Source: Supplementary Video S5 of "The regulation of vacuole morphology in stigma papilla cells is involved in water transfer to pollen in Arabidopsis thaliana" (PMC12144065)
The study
Papilla cells are the long cells on the stigma surface that receive pollen and supply it with water. The authors film vacuoles in living papilla cells before and after pollination, under chemical treatments and in a mutant, and measure pollen hydration separately.

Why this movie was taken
It is one of a set testing chemicals already known to affect vacuoles, compared with mock treatment. This unpollinated papilla cell was treated with 500 µM PDMP, which alters sphingolipid (ceramide) levels; the stigma was air-dried for at least 30 min before imaging. The plant carries 35Spro-TTS::GFP in the Col-0 background: GFP (green) is targeted to the tonoplast, the membrane bounding the vacuole, so vacuole interiors are dark. Single panel, one cell, tip presumably at the top as in the paper's figures. Confocal imaging, one frame every 10 s, printed clock 0 to 590 s. The paper's figures use the medial slice of a 4 µm stack; the movie probably does too. Scale bar 10 µm.

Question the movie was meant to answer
How do the shape and arrangement of the vacuoles behave over 10 min in a PDMP-treated, unpollinated papilla cell?

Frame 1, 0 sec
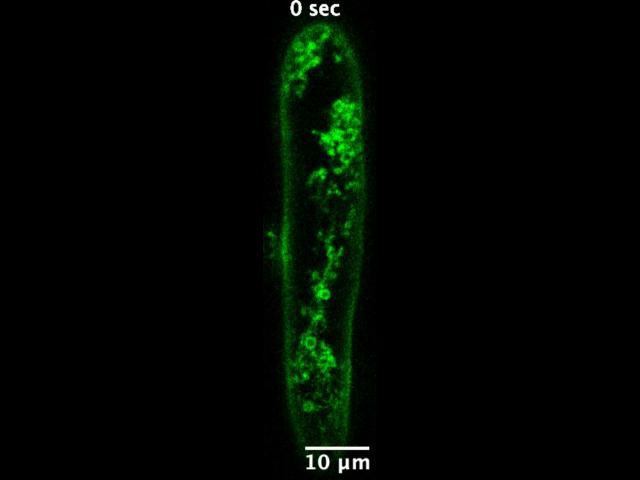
This unpollinated papilla cell is a single elongated cell of the stigma surface, built to hold water and pass it to a dry pollen grain. In plant cells generally, vacuoles store much of that water and support turgor, and their tonoplasts are remodelled by fusion, fission and actin-driven movement. PDMP inhibits glucosylceramide synthesis, shifting the ceramide balance of membranes, and in Arabidopsis root cells it changes vacuole shape [cited in PMC6219604]. The movie asks how stable the vacuolar system is under that treatment.

At 0 s the tonoplast marker outlines many small, round compartments, mostly about 1–2 µm across, rather than only one smooth vacuole boundary. They are packed in groups at the tip, below it against one flank, and toward the base, with a chain linking the mid-cell to the basal group; a short tubule or strand projects from the subapical cluster. The broad dark spaces between them are probably lumens of larger vacuoles, with the small compartments lying in cytoplasmic strands or pockets, but cytoplasm without labelled membrane would also look dark. The faint cell margin could be tonoplast pressed to the cortex or wall autofluorescence. The mock-treated cell of the same series instead begins with long strands, sheets and bordered dark spaces, so this highly subdivided start could reflect PDMP; with one cell each and no pre-treatment frame, that remains a guess.

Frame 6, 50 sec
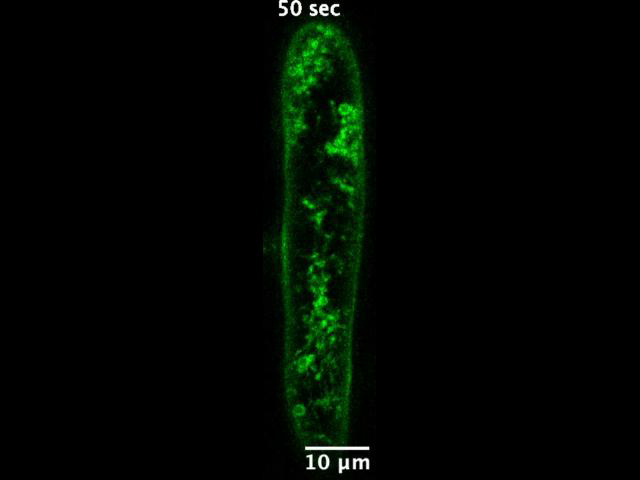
The cell keeps its tonoplast system subdivided while redistributing the small vacuoles, which points to active cytoplasmic transport rather than a frozen system. The basal group spreads tipward until it merges with the mid-cell chain into one looser axial band, while the tip group extends down the flank opposite the subapical cluster. That cluster stays against its own flank but thins, and the vacuoles just below it become sparse. At 10 s the short projection gives way to a fainter thread about 5 µm long, reaching a small body near the opposite flank; it is gone by 20 s and was probably a tubule or thin strand.

Movement is uneven: one ring near the base stays recognisable and shifts only about 1–2 µm, while its neighbours rearrange between frames, so whole-cell drift cannot explain the change. Myosin-driven movement along actin strands is the likely cause, though actin is unlabelled and vacuoles can also leave the optical plane, which could account for some of the thinning. Rings remain about 1–2 µm, with no clear fusion or fission. The mock cell's tonoplast also rearranges within 10 s, so PDMP has not stopped this motility, though one cell each cannot show a modest change.

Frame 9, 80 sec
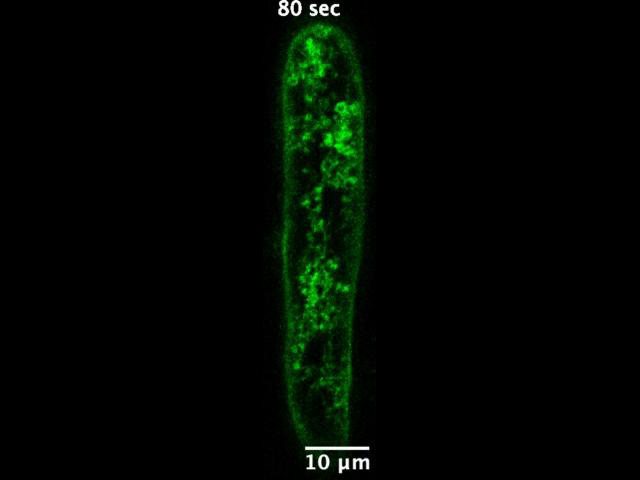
The cell keeps reshuffling its small vacuoles within seconds, while the larger groupings last longer than the positions of their members. The subapical cluster holds its flank, but by 80 s rings fill the sparse cytoplasm just below it, and others scatter across the dark gap toward the opposite flank. In the lower half, the loose axial band gathers into a denser mid-cell mass, leaving a clearer space beneath it. The basal ring tracked earlier is no longer recognisable by 60 s, so it moved away or left the optical plane.

At 70 s small vacuoles line up in a file running tipward from the mid-cell mass, which fits transport along a cytoplasmic strand, probably actin-supported. Their rapid entry into dark areas without a continuous tonoplast border weakens my reading of these areas as large-vacuole lumens; unlabelled cytoplasm, or strands shifting through the plane, could also explain it. Rings stay about 1–2 µm or smaller, with no fusion resolved: the vacuoles remain motile yet subdivided.

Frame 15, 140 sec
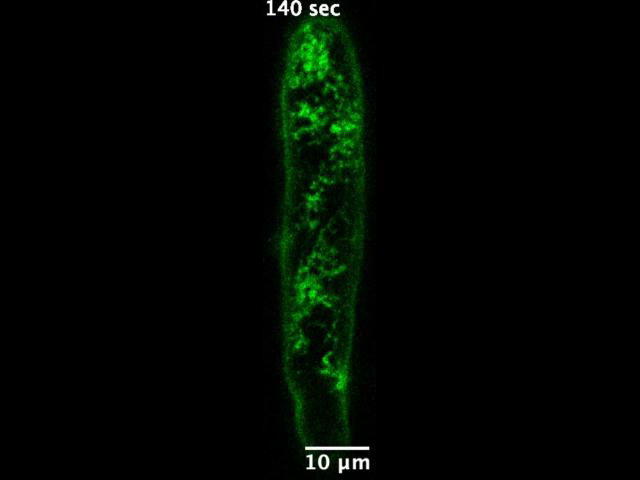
The cell spreads its subapical vacuoles across its width while clearing them from much of its base, so the larger groupings are also remodelled within a minute. Through 100 s the subapical cluster stays dense on its flank; from 110 s small vacuoles form a looser band reaching the opposite flank, and by 140 s this has broken into irregular patches. The tip group becomes denser, and the mid-cell mass persists but looks looser.

Near the base, scattered vacuoles thin out from 100 s, leaving an elongated strand along one flank at 120 s and a compact cluster there by 140 s. A thin oblique strand above the mid-cell mass at 130–140 s suggests a cytoplasmic track or a tonoplast tubule. The rounded edge of the basal dark space at 130 s makes a larger vacuole lumen plausible again, though it is brief. Myosin-driven streaming probably carries these groups, but exchange with other planes could contribute. Rings are less distinct at 140 s, perhaps from tubular shapes or motion; I cannot resolve fusion.

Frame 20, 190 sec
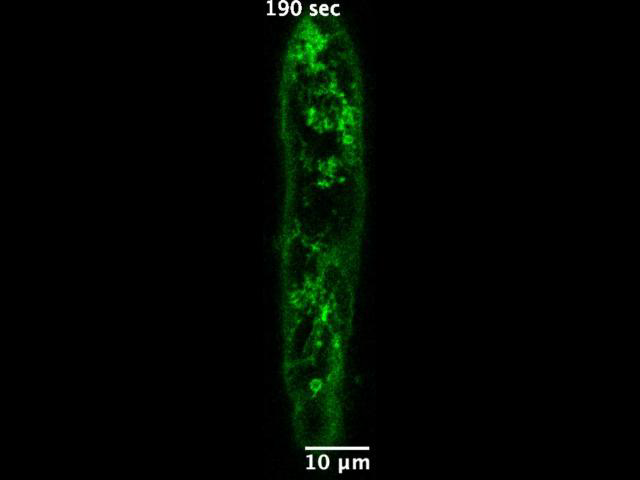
The cell is carrying small vacuoles from its base toward its tip while larger membrane-bounded spaces become clearer there. The compact basal cluster advances tipward along its flank from 140 s and reaches the mid-cell mass by 190 s, about 9 µm at roughly 0.2 µm/s if it is the same group throughout. A separate ring about 2 µm across enters near the base at 160 s and follows, at first about 0.3 µm/s, then more slowly. Its thin tail could be a tonoplast tubule or a neighbouring strand. Such directed runs fit myosin-driven transport on actin better than diffusion.

By 180 s a smooth, rounded border closes the basal dark space, and by 190 s thin walls and a cross-strand divide the region above it. This strengthens the large-vacuole reading, with cytoplasmic strands between lumens, although a focus shift could also expose these borders. Vacuoles thin out between the subapical groups and mid-cell mass, while the tip group persists. No fusion is resolved.

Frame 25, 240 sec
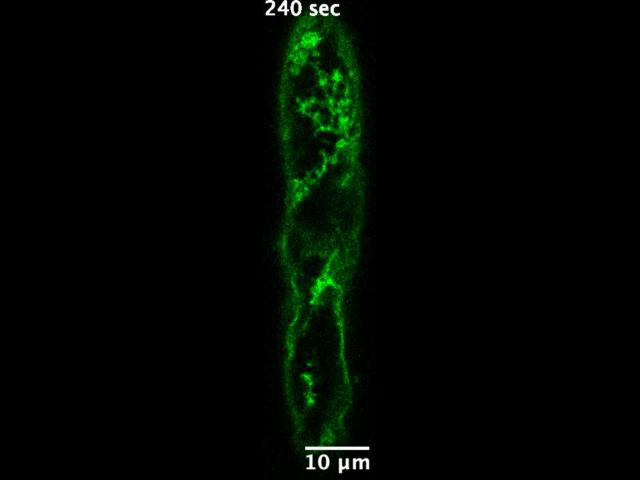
The cell now partitions its interior more clearly: smooth tonoplast borders outline broad dark spaces, while small vacuoles lie in narrow strands between them and, in the lower half, within the largest space. There, a cross-wall arching over the basal space at 200 s disappears by 210 s and an oblique wall fades by 230 s; by 230–240 s one smooth border surrounds a space over 20 µm long. This strongly supports a large vacuole lumen; neighbouring lumens may have joined, but walls leaving the plane would look the same. The mid-cell mass thins to a bright junction where membranes converge, probably a cytoplasmic node.

In the upper half, a loose cluster stretches from 210 s into an oblique file of small vacuoles crossing the cell by 240 s, probably in a transvacuolar cytoplasmic strand.

The basal ring barely moves until 210 s; it may then run to the node at about 0.6 µm/s, though its identity is uncertain. At 200 s its membrane is about 1.4–2.3 times as bright as the borders around it, so it could be a bulb, a folded tonoplast body known to project into vacuole lumens [PMC4411111], rather than a separate vacuole. A new group entering near the base at 220 s shows that the earlier clearing was not permanent. The tip and subapical vacuoles stay small and subdivided.

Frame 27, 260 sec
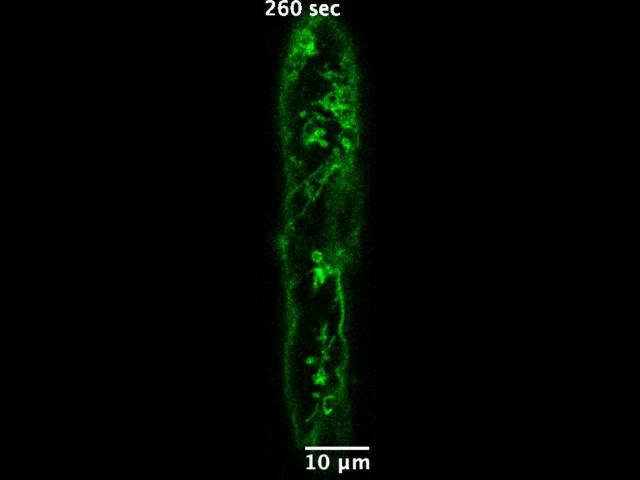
The cell is again moving small tonoplast-bound bodies tipward from its base. The basal group grows into a file of rings and short rods or tubules about 14 µm long, as more enter behind it by 250 s. Its front advances about 6 µm in 20 s (0.3 µm/s), but its densest part moves less, so this is uneven transport, probably actomyosin-driven, rather than whole-cell drift.

Smooth tonoplast still borders the space on both flanks, so the large-lumen reading holds, and the file lies within that outline without a visible border of its own. It may run along an unresolved transvacuolar strand, or its members may be bulbs and folds of tonoplast projecting into the lumen. The open, C-shaped ring near the base suits either a bent tubule or a bulb, which in other plant cells need not be fully closed [PMC1190192].

The oblique file thins to a line at 250 s and separates into fine, diverging membranes by 260 s, as expected if a strand between lumens loses most of its vacuoles. The mid-cell node compacts, with a distinct 1.5 µm ring beside it at 260 s. Subapical vacuoles separate into flank and central clusters. No fusion is resolved.

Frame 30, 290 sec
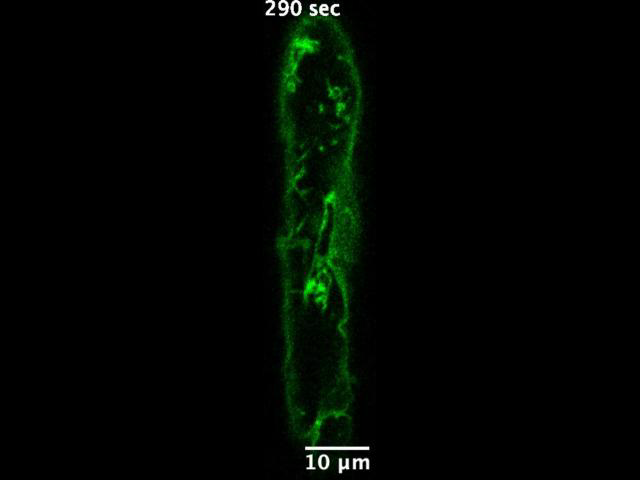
The cell delivers the basal group of vacuoles to the mid-cell node and leaves the lower space nearly empty. The group advances at about 0.4 µm/s until 280 s, compacts into a bright body and curved ring or tubule, then slows as it joins the node by 290 s. This pattern fits actomyosin transport along a track that ends or branches there. A tonoplast border now closes the base of the cleared space and, with the flank borders, completes the outline of a large lumen; the group probably crossed it along a thin strand or as bodies attached to its tonoplast.

Tipward of the node, paired membranes enclose a dark slit about 10 µm long by 290 s, probably a narrow vacuole or a gap between strands. The ring beside the node looks filled at 270–280 s, as expected when its cap is sectioned.

The subapical clusters put out thin, tubule-like threads at 270–280 s, then thin to a few rings, dispersing or leaving the plane, while the tip group persists. No fusion is resolved.

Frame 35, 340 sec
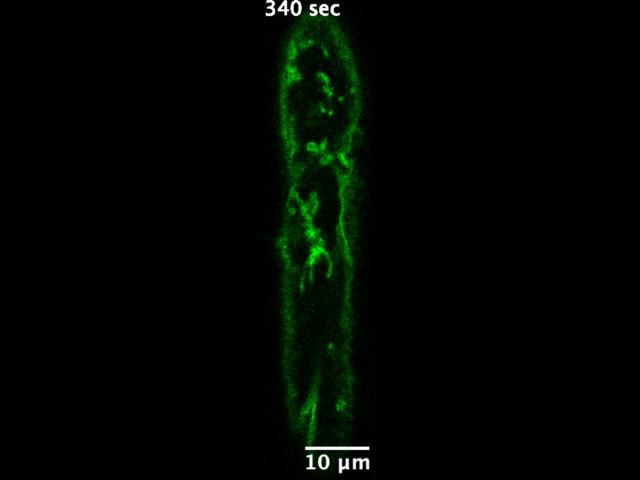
The cell draws its mid-cell vacuolar mass out into a branched, tubular network, then carries it tipward. From 300 s, fine threads trail from the mass toward the base. By 320–330 s it opens into linked threads with cross-bridges, and by 340 s it gathers higher up with a few curved tails. It barely moves until 320 s, then shifts about 4 µm between 330 and 340 s, so the node is not the fixed track end I proposed. Pulling by myosin on actin could stretch tonoplast this way. Some apparent separate vacuoles may therefore be connected tubules, although thin sheets cut edge-on look similar.

Tipward, a membrane junction advances at about 0.3–0.4 µm/s until 310 s, then stalls. By 330 s a smooth border encloses a space about 16 µm long at the tip, probably a large lumen; small vacuoles within its outline may lie in strands or invaginations. The narrow slit below widens, favouring a lumen there too. At the base, the closing border gives way to a longitudinal strand by 340 s. No fusion is resolved.

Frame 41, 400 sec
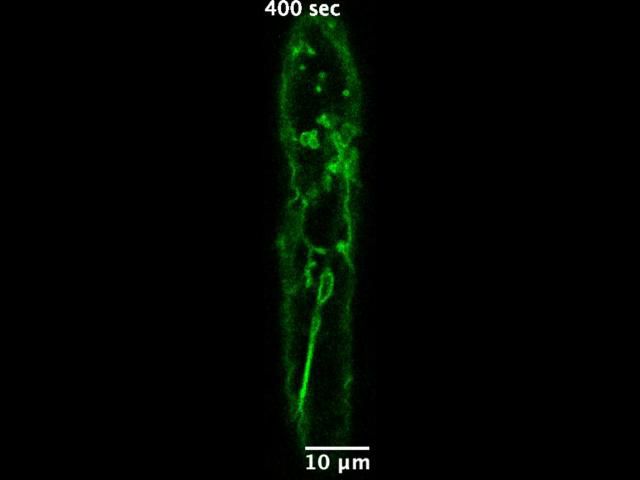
The cell draws part of its basal vacuolar membrane into a long tubule with a swollen end. From 340 to 380 s the strand keeps its forked base of paired membranes while its tapering front creeps tipward at about 0.2 µm/s. From 380 s its leading loop then runs tipward at about 0.8 µm/s, the fastest movement so far. By 400 s an elongated, closed loop about 5 µm long heads a straight, roughly 17 µm tail, with a smaller swelling between. The tail's basal end barely moves, so this looks like stretching from an anchor, probably by myosin on actin, although a cytoplasmic strand squeezed between large lumens could look similar.

The mid-cell network does not continue tipward as I suggested: its centre falls back about 3 µm toward the base as it thins to a branched thread by 370 s and leaves fragments. Small vacuoles accumulate on one subapical flank by 390 s, from an unknown source. Below them, borders outline a rounded space about 8 µm long.

Subapical vacuoles alternate between rods and 2–3 µm rings, touching and separating. They are deformable, but no fusion is resolved.

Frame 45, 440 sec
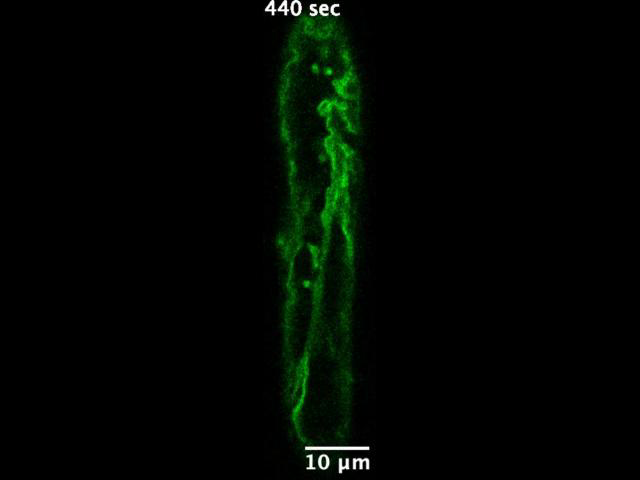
The cell extends its basal membrane strand into the subapical region, so one continuous partition now runs along much of its length. From 400 to 410 s the loop at its front, if it is the same loop, advances about 11 µm (roughly 1.1 µm/s) to the subapical flank, while the basal end stays put. This speed fits myosin-driven streaming. By 430–440 s, paired membranes near the base and a long dark space on either side favour a cytoplasmic strand between two large lumens over the single tubule I proposed, though a flattened tubule could look similar.

The subapical vacuoles give way at 420 s to a broad, diffuse membrane, probably tonoplast seen face-on, then to folded membranes joined by a thin thread at 430 s. These gather along one flank, leaving a dark space over 20 µm long opposite. Flattening, fusion or loss from the plane could each remove the rings. Mid-cell threads briefly bridge to the flank, then fragment; a few small bodies persist at the tip.

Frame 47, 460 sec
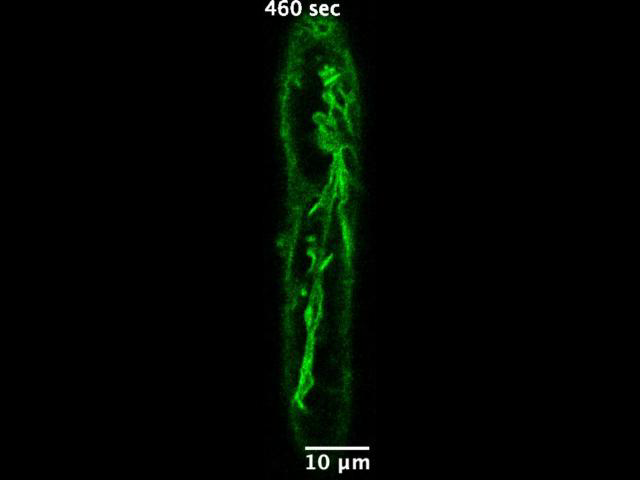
The cell keeps its axial membrane strand but remodels it along its length, and small vacuoles and tubules probably load into it from neighbouring cytoplasm. By 460 s the strand brightens in the lower half, opens into a slit about 8 µm long bounded by paired membranes, and ends in a hook short of the base, where its earlier continuation has faded. The dark spaces on either side now seem to meet around that end. So two separate lumens, as I proposed, look less certain; one lumen crossed by a strand that leaves the plane is also possible.

At 450 s a thin, free-ended thread bends off the strand beside a rod about 3 µm long, suggesting tubules or flattened vacuoles.

Subapically, tonoplast folds into a serpentine at 450 s, so some "rings" may be lobes of one membrane. By 460 s these gather into a lobed mass and mesh above a junction from which strands fan toward the base, fitting actomyosin-driven gathering. The large space opposite persists; no fusion is resolved.

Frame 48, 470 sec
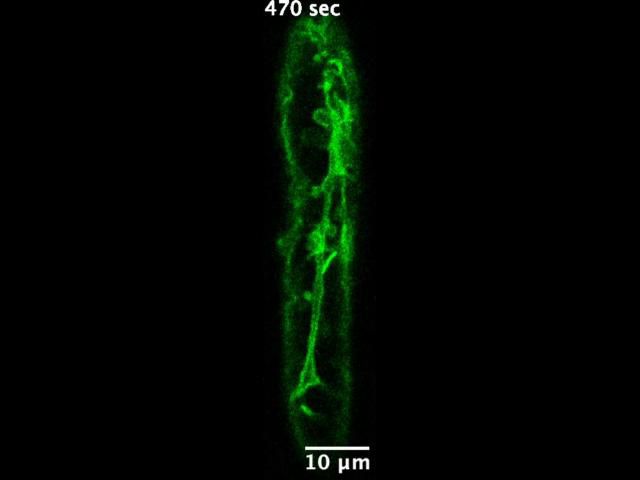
The cell pulls its axial strand taut and anchors it at the base, while the subapical membranes compact against one flank. The strand's mid-length slit closes, and its basal hook becomes a triangular fork with one arm reaching the cell margin. Such flared junctions are typical where transvacuolar strands meet cortical cytoplasm, so the earlier hook was more likely a strand leaving the plane than a free end. A detached rod just below may be a tubule or another part of the fork.

Subapically, the lobed mass lengthens into a band, and its junction shifts about 3 µm toward the base. One rounded lobe, 2–3 µm across, stays at nearly the same level and shows a clearer lumen, so the mass deforms rather than drifting as a unit. A curved tonoplast border now closes the basal end of the large space opposite, strengthening its reading as a large lumen.

At mid-cell, scattered bodies give way to a cluster of small rings on the strand, probably gathered by actomyosin. Large and small compartments thus coexist; no fusion is resolved.

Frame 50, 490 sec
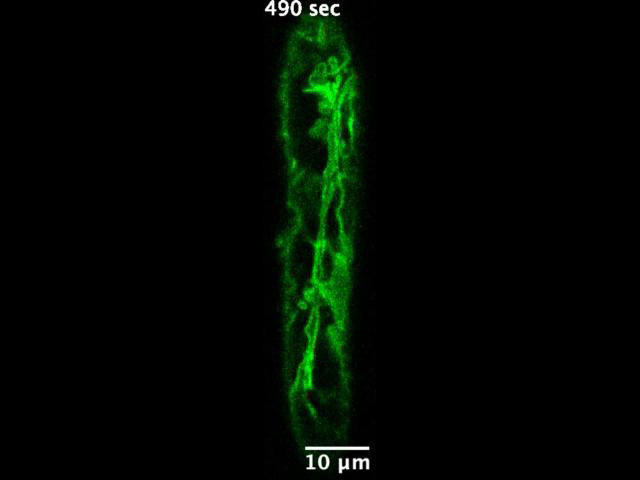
The cell concentrates its subapical tonoplast at the tipward end of the flank band while the axial strand loosens into paired membranes and branches. At 480 s the band, almost evenly bright along its length before, is brightest near its tipward end, capped by small rings and a side loop, while its basal end thins and splits at about the same level. By 490 s a spike about 4 µm long projects beneath that loop into the large dark space, probably a tubule being pulled out or a sheet seen edge-on. Lobes below look filled, as expected when their caps are sectioned.

At mid-cell the ring cluster leaves the strand. Diffuse signal on the nearby flank becomes an oblique bridge to the strand by 490 s, probably face-on tonoplast, with a closed dark space about 5 µm long just tipward. One small vacuole beside the strand barely moves, so remodelling is local, which fits actomyosin pulling.

At the base, the rod joins the strand at 480 s and looks separate again by 490 s, so it is more likely part of the strand weaving through the plane than a detached tubule. No fusion is resolved.

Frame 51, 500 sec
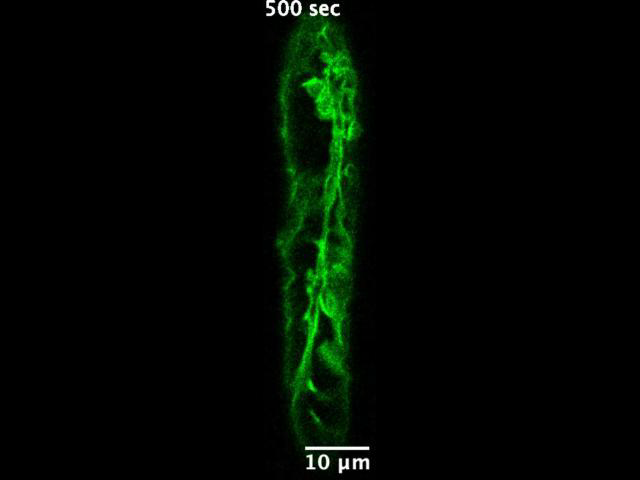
The cell tightens the lower axial strand toward one flank while tonoplast on the opposite flank opens into broader, curved surfaces. Below mid-cell the paired membranes draw together into a nearly straight strand reaching the cell margin. The bright mass at its basal end is gone, leaving a small body and the rod as separate pieces, either detached or linked outside the plane.

The oblique bridge becomes a rounded lobe with a sharp curved border, probably a vacuole or folded sheet cut partly through its cap. The diffuse patch below shifts about 3 µm toward the base (0.3 µm/s). That is opposite to the recent tipward runs, so remodelling here is not all one-way; actomyosin pulling is likely, but changing tonoplast curvature could also displace the patch.

Subapically, the spike gives way to a broad wedge over a meshed lobe, making a sheet or fold likelier than the tubule I favoured. Small rings persist tipward and along the flank. The large space beside them persists, and no fusion is resolved.

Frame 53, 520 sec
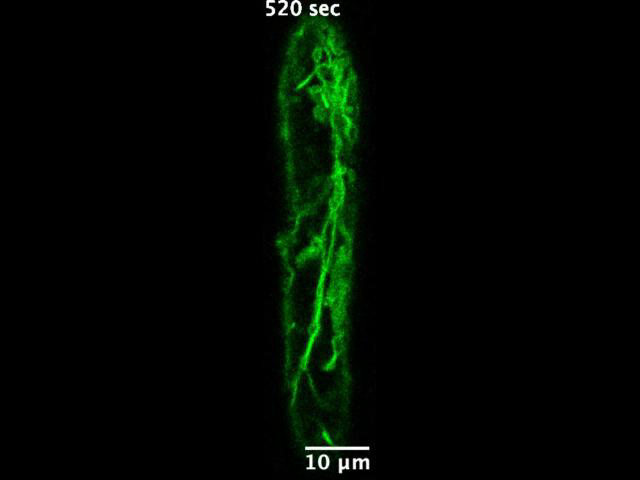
The cell repeatedly switches its tonoplast between broad surfaces and narrow strands, in step with no single streaming direction. At 510 s diffuse membrane fills the mid-cell between the axial strand and one flank, probably tonoplast seen face-on. By 520 s a dark gap separates a taut strand of paired membranes from a roughly 13 µm sheet along that flank, whose basal tail ends in a hook, while a lobe about 5 µm long extends from the strand toward the other flank. A fold shifting through the plane could mimic this separation.

Subapically, the wedge gives way to a thin rod beside small rings, tipward of a filled lobe, then to a straight rod about 4 µm long joined to an open mesh. This makes tubules plausible again, perhaps pulled along actin, though an edge-on sheet remains possible.

At the base, the strand forks again by 520 s, with a faint arm running toward the detached rod, favouring a link outside the plane. The large subapical space persists; no fusion is resolved.

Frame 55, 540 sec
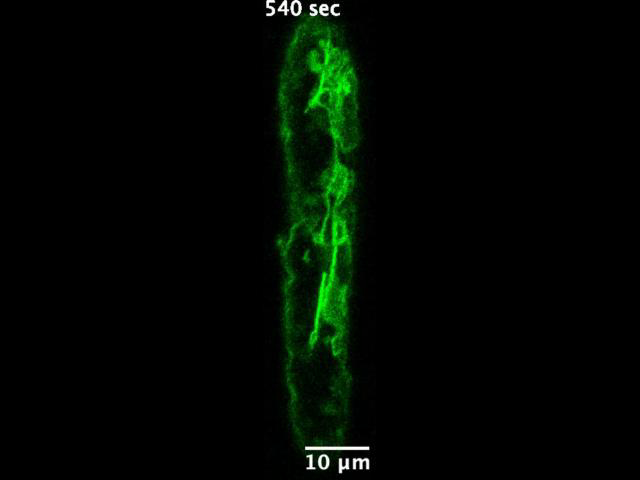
The cell loses its axial strand's basal connection and breaks the strand into overlapping pieces. By 530 s both fork arms are gone and the visible end lies about 7 µm farther tipward; it recedes another 2 µm by 540 s, leaving a rod about 11 µm long beside a second segment. Recoil or myosin-driven withdrawal after release could do this, but the strand leaving the plane would look the same. The basal anchoring I described is therefore temporary at best. The rod near the base fades too, leaving a broad dark space.

At mid-cell, tonoplast spans from the strand to the flank as a taut bridge at 530 s; by 540 s the span is gone, leaving a small isolated body, a cluster on the strand and a short curved membrane arm rising from the flank. The bridge probably snapped, retracted or shifted out of plane.

Subapically, the straight rod gives way to a curved one, then to a tapered spike beside a small closed compartment, and a rounded border closes a flank pocket. The flank margin's wavy contour favours cortical tonoplast over wall signal there. No fusion is resolved.

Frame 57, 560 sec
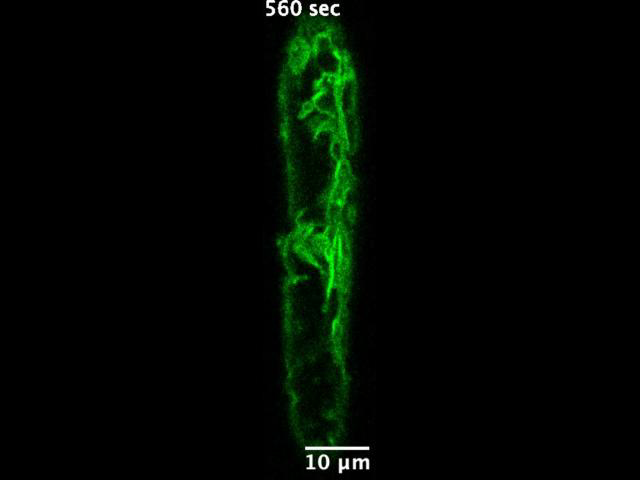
The cell continues withdrawing its axial strand tipward and rebuilds the mid-cell tonoplast bridge it had just lost. The overlapping pieces draw side by side by 550 s; the strand's basal end then recedes about 4 µm in 10 s (0.4 µm/s), leaving a broad basal dark space crossed by no clear strand. This fits myosin pulling or release of tension, with loss from the plane still possible. The curved membrane arm on the flank lengthens until it nearly meets the strand at 550 s, and by 560 s a fan of folds reaches the strand, with a short spur below. Re-bridging within 20 s makes the permanent snapping I suggested less likely than folding or a shift out of plane.

Subapically, the diffuse mass gives way to a continuous flank strand with side branches by 560 s. A closed loop about 3 µm long looks isolated at 550 s, then a similar loop ends a branch, so isolation in one slice is not evidence of fission. At the tip, a rounded patch, probably a vacuole cap, appears on the opposite flank beside a newly outlined lumen. No fusion is resolved.

